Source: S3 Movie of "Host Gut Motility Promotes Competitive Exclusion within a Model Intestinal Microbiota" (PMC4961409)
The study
The authors raise zebrafish larvae germ-free, colonise them with one or two bacterial species native to the zebrafish gut (Aeromonas and Vibrio), and follow the bacteria inside the living intestine with light sheet fluorescence microscopy and by plate counts.

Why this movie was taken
It is part of the description of each species alone in the gut, whose wall makes periodic contractions. A 6 days post-fertilization larva was inoculated at 4 days with Vibrio only. The Vibrio carry a constitutively expressed green fluorescent protein (GFP), shown here in greyscale, so bright signal reports bacteria; the paper notes that intestinal mucus is also autofluorescent (a grey haze). For imaging, larvae are anaesthetised and held in agar at 28°C. It is a single panel showing one optical plane in the intestinal bulb, the front part of the gut. Frames are about 1 s apart, and the printed clock runs from 0 to 4.816 min. Scale bar 50 µm.

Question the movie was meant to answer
How are the Vibrio distributed in the intestinal bulb over several minutes, and what, if anything, happens to that distribution when the gut contracts?

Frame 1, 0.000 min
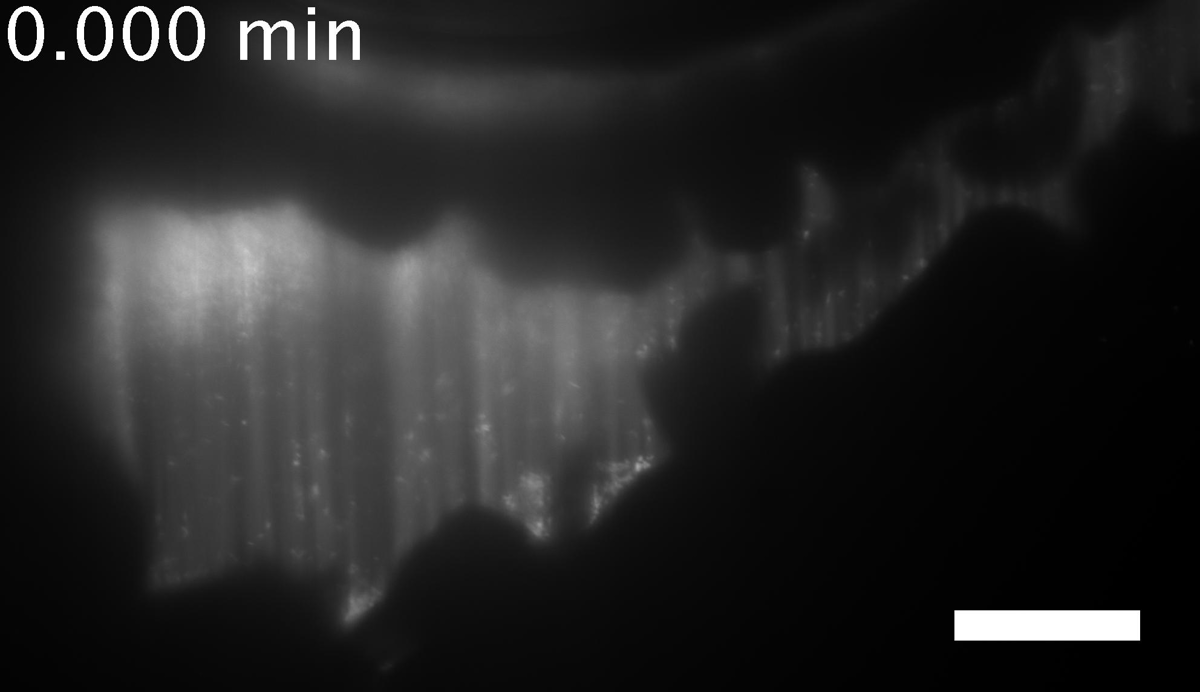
The intestinal bulb is the wide front part of a gut that has no stomach: a single, folded layer of epithelium encloses a lumen of fluid and mucus. In larval zebrafish generally, smooth muscle around this layer, coordinated by enteric neurons and pacemaker cells, contracts in waves that mix the contents and push them along. A resident bacterium must therefore divide, swim or hold on fast enough to offset washout. Here Vibrio has had about two days alone in a formerly germ-free gut, and the movie tests whether contractions rearrange or expel it.

At this moment the bulb is open, its unlabelled wall dark and its folds bulging into the lit lumen, which tapers to a narrow passage, probably toward the midgut. Vibrio occur mostly as separate small GFP points scattered through the lumen, with denser collections in recesses between folds, rather than as one large aggregate. The bright haze against one wall could be a crowd of bacteria blurred by swimming or lying out of focus, but autofluorescent mucus probably contributes; vertical stripes are probably light-sheet shadowing, so they do not map density. One frame cannot show swimming or contraction. A free-swimming population should refill disturbed space quickly, whereas trapped cells should move with mucus or wall.

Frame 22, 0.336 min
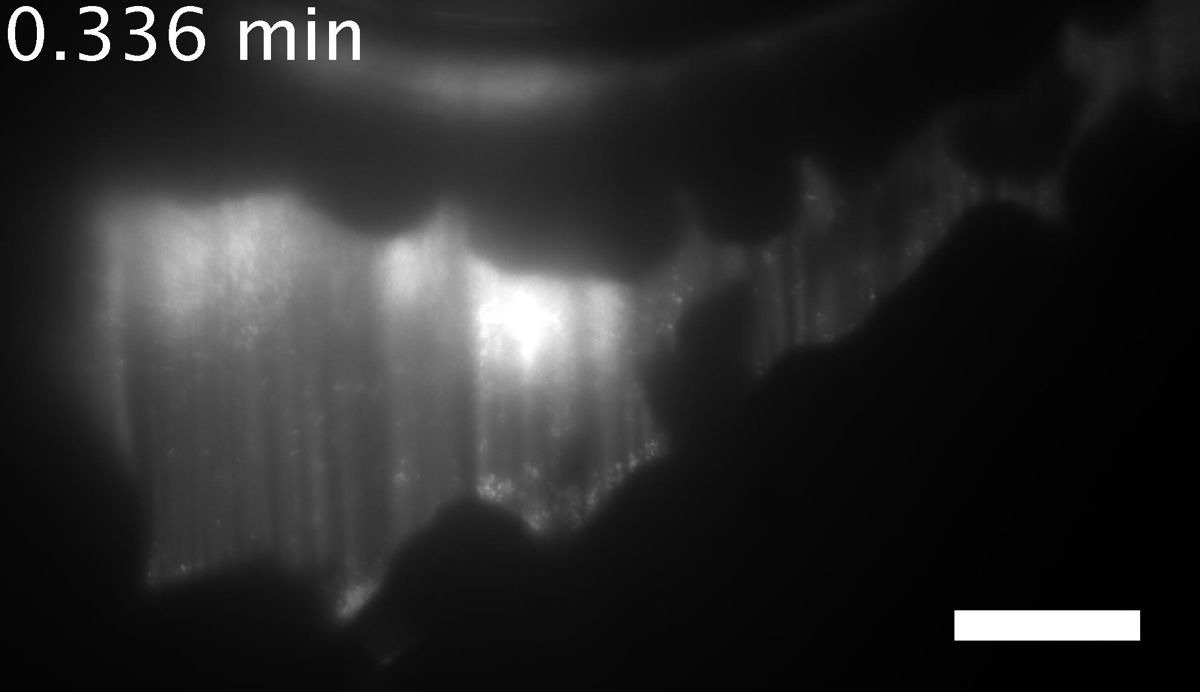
The gut sends a squeeze along the narrow passage toward the bulb, with no net expulsion so far. The far end of the passage narrows first, at 0.128 min, its middle almost loses its lit lumen at 0.160 min, and by 0.224 min it is open again. A travelling ring of smooth muscle probably squeezed it shut for a few seconds, although tissue swinging through the optical plane could look similar. The stretch nearest the bulb only narrows, so the wave fades before it reaches the mouth.

In the bulb, the haze beside the folded wall starts to brighten before the passage narrows, dips only slightly as it reopens, and has about doubled by 0.336 min. The rise is therefore only loosely tied to the squeeze. GFP synthesis and cell division are far too slow for it, so dense bacteria or mucus probably moved into the plane, by swimming or by flow.

Scattered Vibrio change position between frames, which either swimming or flow could explain. The collections in the wall recesses stay put, though two of them now form a nearly continuous rim, suggesting that folds shelter them.

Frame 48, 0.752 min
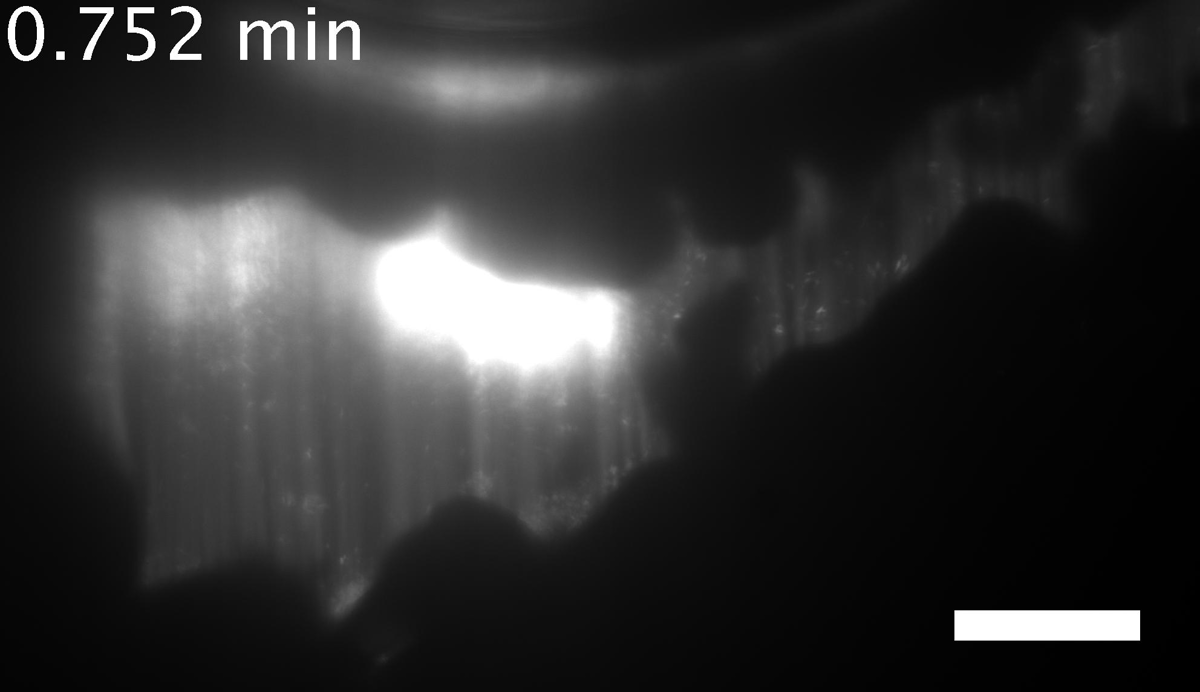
Repeated wall contractions are stirring the bulb, and a dense crowd of Vibrio, probably with some mucus, is building up in this plane against one folded wall. Two more waves run along the passage toward the bulb. The far end narrows at 0.352 min and the middle is a faint line by 0.384 min; the far end narrows again at 0.592 min and the middle, less completely, at 0.624 min. With the first wave they are about 14 s apart, which strengthens the case for rhythmic muscle activity.

The wall patch expands across a neighbouring fold by 0.544 min and then grows more slowly, by about a fifth, until 0.752 min. Its end nearest the passage dims at both narrowings and recovers afterward by roughly 12 µm, so contractions probably shift this edge while the bulk persists. Active swimming could gather the cells, but flow carrying an existing crowd into the plane fits too. Saturation hides individuals, and any further rise in density.

The rim in the opposite recesses now has fewer distinct cells, so the folds' shelter looks leaky, unless those cells only moved out of focus. There is still no sign of bulk expulsion.

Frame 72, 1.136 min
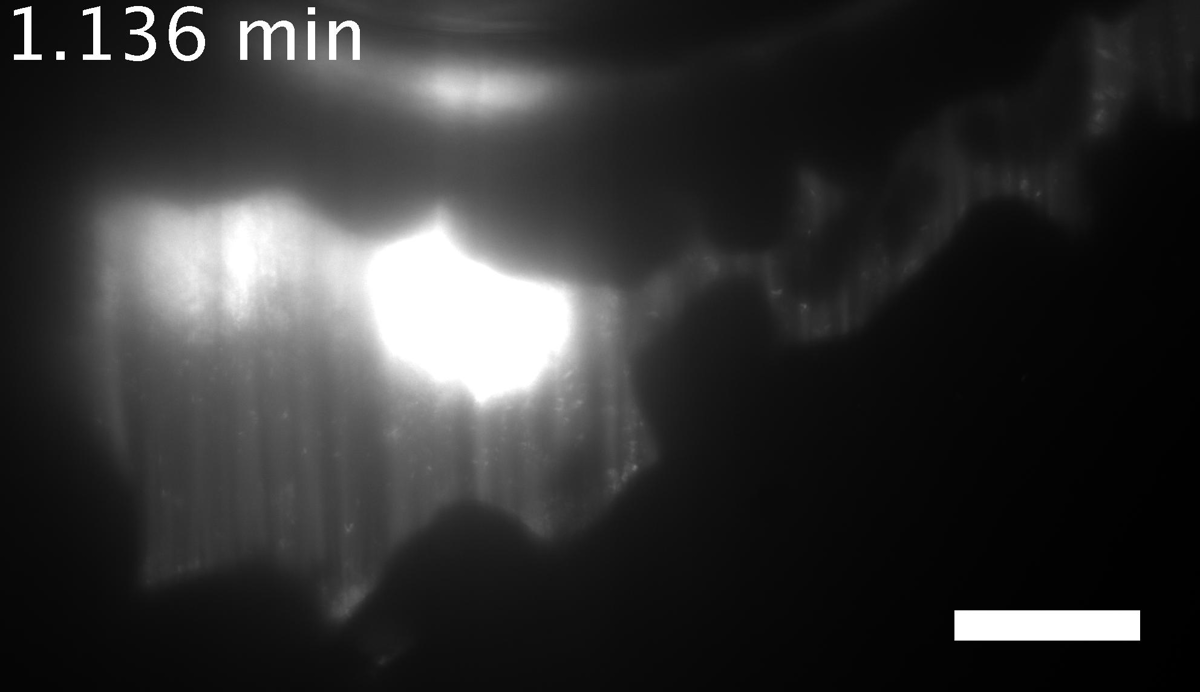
The gut sends two weaker, slower waves toward the bulb, and the dense Vibrio crowd is reshaped but not driven out. The far passage narrows at 0.816 min and the mouth slightly at 0.912 min, about 6 s later; the far passage narrows again at 1.056 min, and at 1.136 min the wall bulges in and squeezes the lumen near the mouth to thin slits. The rhythm of about 13 s continues although neither wave closes the passage completely.

The crowd's end nearest the passage dims and partly recovers twice by 1.008 min, then dims again, shifting by about 10 µm each time. Those flickers come faster than the waves, so swimming at the margin, changing focus or shadowing probably adds to muscle-driven movement. By 1.136 min the crowd has drawn back from that end, reaches about 8 µm deeper into the bulb and covers about a quarter more of the plane than at 0.752 min, while the haze farther from the passage brightens. Displacement alone would not enlarge it, so more Vibrio or mucus probably entered the plane.

The crowd stays against the same folds. Either mucus and dense packing hold it together, or swimming cells keep regathering there. The passage shows only faint haze and scattered points, so no bulk expulsion is visible.

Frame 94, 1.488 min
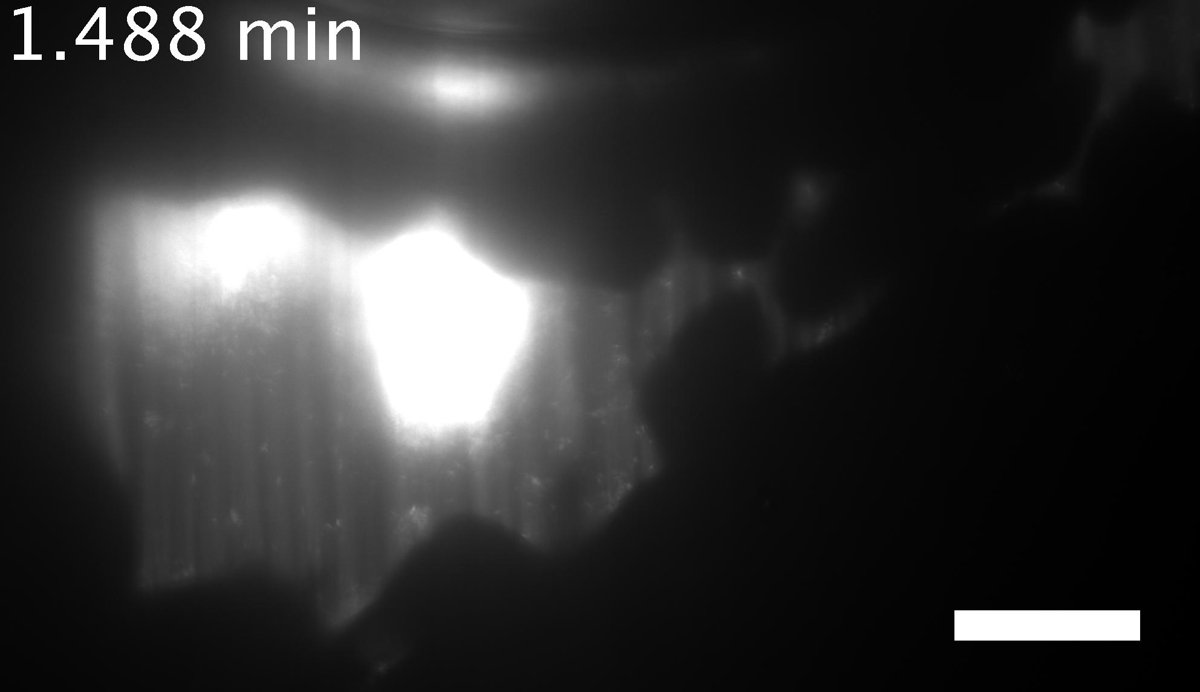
The gut delivers its strongest squeeze so far, and the dense Vibrio crowd deforms and pulls away from the passage without breaking up. A weak wave narrows the far passage at 1.248 min and fades on the way to the mouth. The next starts about 13 s later and does not fade: the far end narrows at 1.456 min, is shut at 1.472 min while the mouth is still open, and by 1.488 min much of the passage has collapsed. A ring of muscle is probably travelling toward the bulb, though tissue moving through the plane could exaggerate the collapse.

The crowd spreads toward the passage by 1.376 min. Within about 4 s of 1.424 min its edge withdraws roughly 20 µm and the crowd stretches across the bulb. The withdrawal starts while only the far passage is narrowed, so fluid pushed ahead of the ring probably carries it. Such cohesive deformation fits a densely packed, soft mass, with mucus or swimming perhaps keeping it together.

A second dense patch forms in the next wall recess by 1.312 min and persists. The first crowd shrinks by nearly a fifth as it appears but regains that area by 1.376 min, so some cells may have shifted across while most of the gain probably came from outside the plane. Only sparse signal remains in the passage; bulk expulsion is still not visible.

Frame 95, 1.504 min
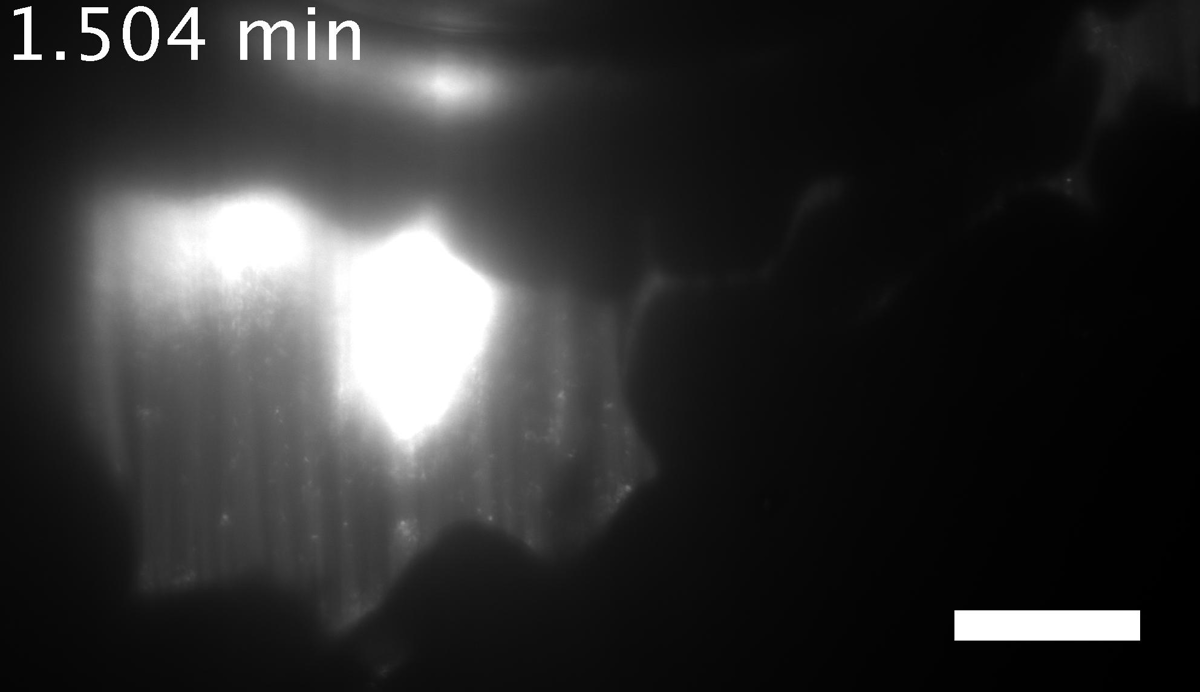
The gut completes its squeeze at the mouth of the bulb, and the closing wall pushes the Vibrio crowd further back from the passage. The slits still open at 1.488 min have collapsed about a second later to a thin line as the folds on both sides meet. The points of Vibrio in those slits are no longer visible, whether displaced or moved out of the plane.

The crowd's passage-facing edge retreats another 9 µm or so, and its free end shifts the same way and tapers from blunt to pointed. Its side against the wall fold moves only a few micrometres. This fits backflow dragging a soft mass that the fold or mucus partly holds, although part of it may have tilted out of the plane. Vibrio can swim this fast, but the shift coincides with closure, so flow is more likely to be the main driver.

The second patch, deeper in the bulb, hardly moves, so the displacement is probably strongest near the closing mouth.

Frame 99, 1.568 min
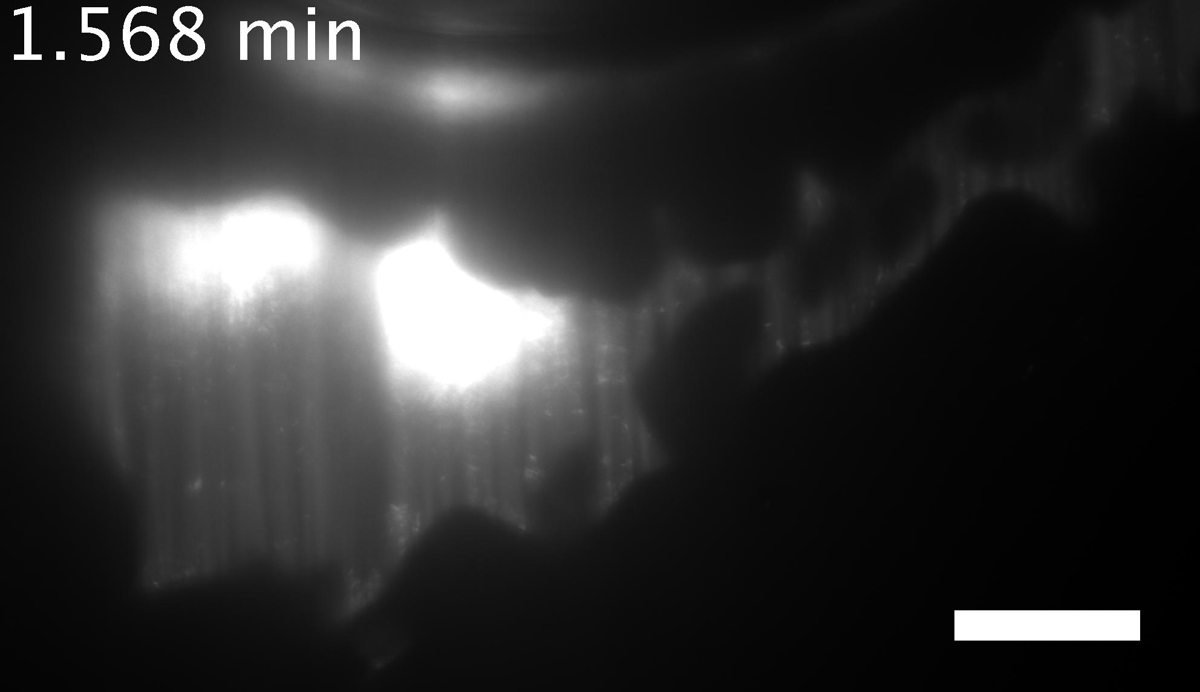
The gut relaxes and the Vibrio crowd swings back toward the passage, recovering about half of the ground lost in the squeeze. The passage reopens in the order it closed: slits reappear farther along by 1.536 min while the bulb mouth is still a thin line, and the mouth parts by 1.552 min. Faint haze and scattered Vibrio are visible in the passage again, so the squeeze did not clear it lastingly.

The crowd's passage-facing edge advances about 16 µm in 4 s, while its pointed free end shortens and swings the same way. Lumen fluid drawn back by relaxation probably carries it. However, it starts moving before the mouth visibly opens, so elastic recoil of mucus, opening outside this plane or swimming may contribute. The dense area in this plane also falls by about 30%, so part of the crowd has probably tilted out of the plane or spread too thin to stay saturated.

Its leading margin is grainy at 1.552 min, then becomes a bright tongue along the wall. This suggests separate cells at a loose edge around a cohesive bulk. The second patch broadens by about a tenth, so the rearrangement now reaches deeper into the bulb.

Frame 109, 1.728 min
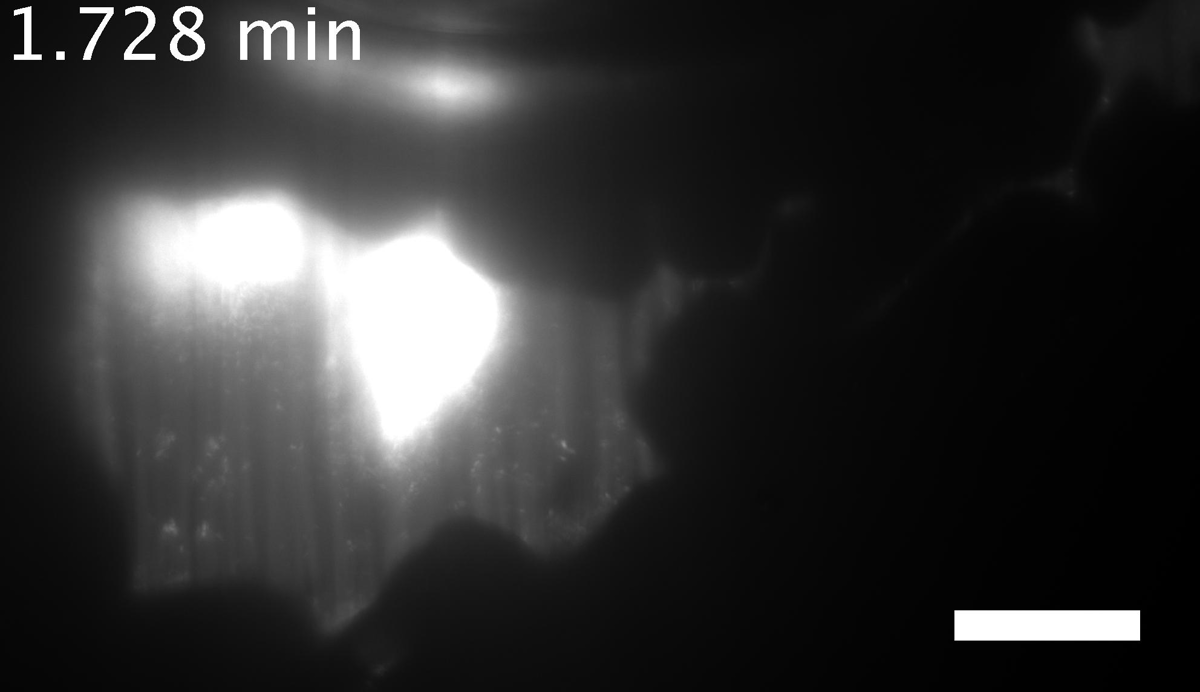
The gut begins another squeeze about 13 s after the last one, and it again travels toward the bulb. The passage is open until 1.616 min. Its far end is closed by 1.648 min and its middle by 1.680 min, while slits near the mouth collapse only by 1.728 min. Haze is brighter again at the farthest visible stretch by 1.680 min, as if muscle relaxes behind a moving ring. Both forward and backward contractions have been described near the bulb of other zebrafish larvae (PMC6357389).

The Vibrio crowd first holds its tongue toward the passage, then starts withdrawing by 1.648 min while the mouth is still open. This fits fluid pushed ahead of the ring better than direct contact with the closing wall. Its passage-facing edge retreats about 17 µm, and its free end swings deeper into the bulb and tapers again. The same deformation on repeat suggests a soft, loosely anchored mass being sloshed, not expelled.

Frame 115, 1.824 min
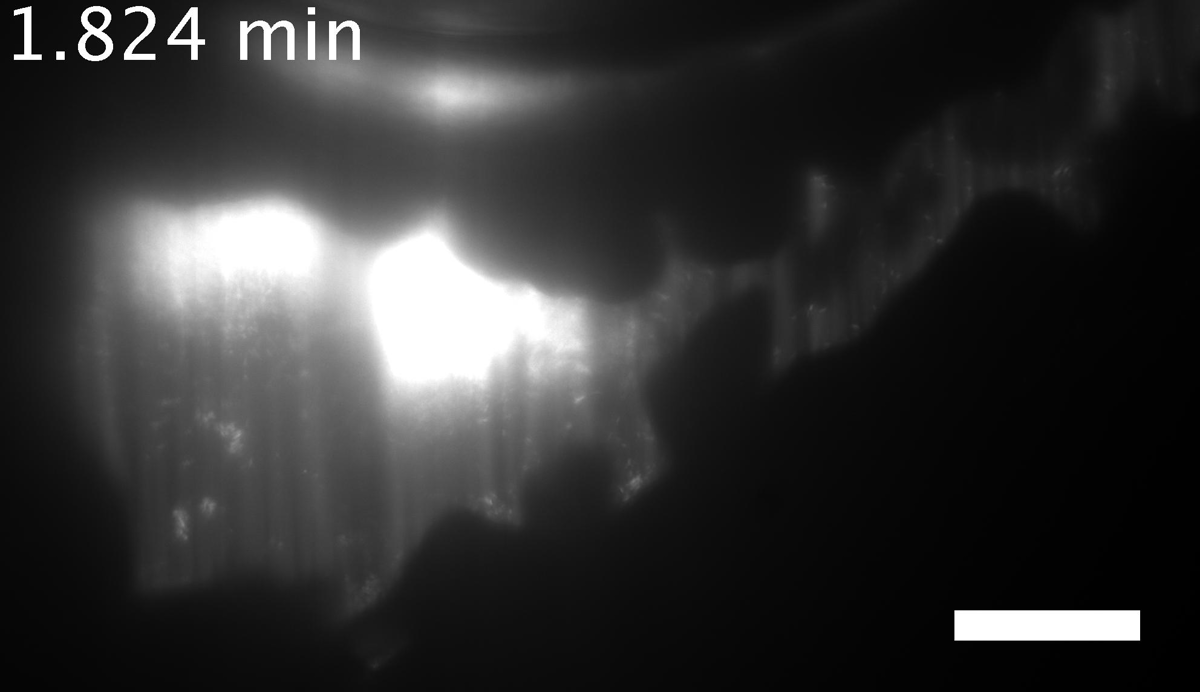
The gut relaxes in the same order it contracted, which strengthens the case for a ring of muscle contraction travelling toward the bulb. The far passage brightens first and slits reopen along its middle by 1.760 min, but the mouth stays pinched until about 1.808 min and is open by 1.824 min.

The Vibrio crowd rebounds in two phases. Its pointed free end blunts slowly while the mouth is still shut, probably through elastic recoil or flow outside this plane. Then, as the mouth parts, a looser, grainy patch of cells appears ahead of the saturated bulk and within a second becomes a tongue along the wall, roughly 20 µm beyond the earlier edge. Suction into the reopening passage probably draws these cells out, though swimming or entry from another depth could add to it.

A fold opposite the crowd also bulges into the lumen, and Vibrio collect in the recess between it and the mouth. Only scattered cells and haze occupy the passage, so most of the visible crowd stays put.

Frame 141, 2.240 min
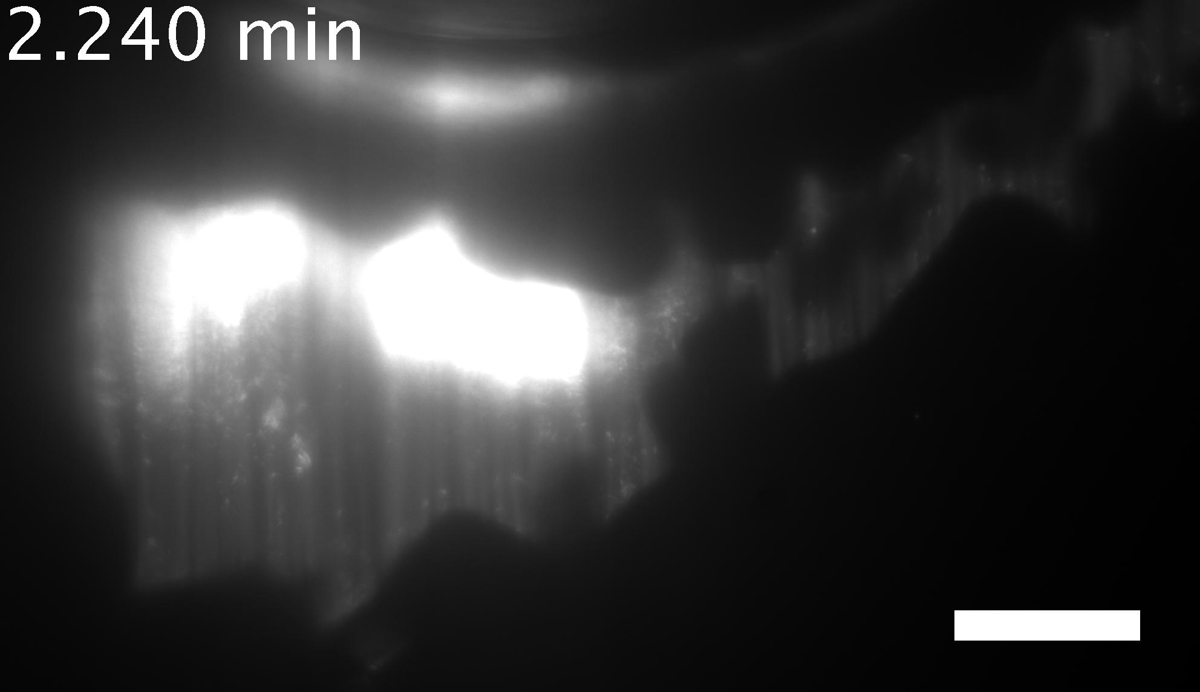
The gut runs through two more waves that close the far passage first, roughly 12 s apart, so a steady rhythm now looks secure, consistent with pacemaker-driven muscle. The far passage is shut at 1.888 min, then reopens while the stretch nearer the mouth is pinched at 1.968 min. The same sequence starts again at 2.096 min, and the passage is open at 2.240 min.

The Vibrio crowd tapers deeper into the bulb in the first wave, rebounds by 2.032 min, rounds up in the second and flattens along the wall again. It does not return to quite the same state. At matching phases its dense part reaches further toward the passage, and what was a grainy tongue at 1.824 min is now saturated bulk. The second patch also extends further into the lumen. Division is too slow for this, so cells were probably recruited by swimming or carried into the plane with mucus. A small loose cluster drifts through mid-lumen, while points in the opposite recesses thin out. Bulk expulsion is still not visible.

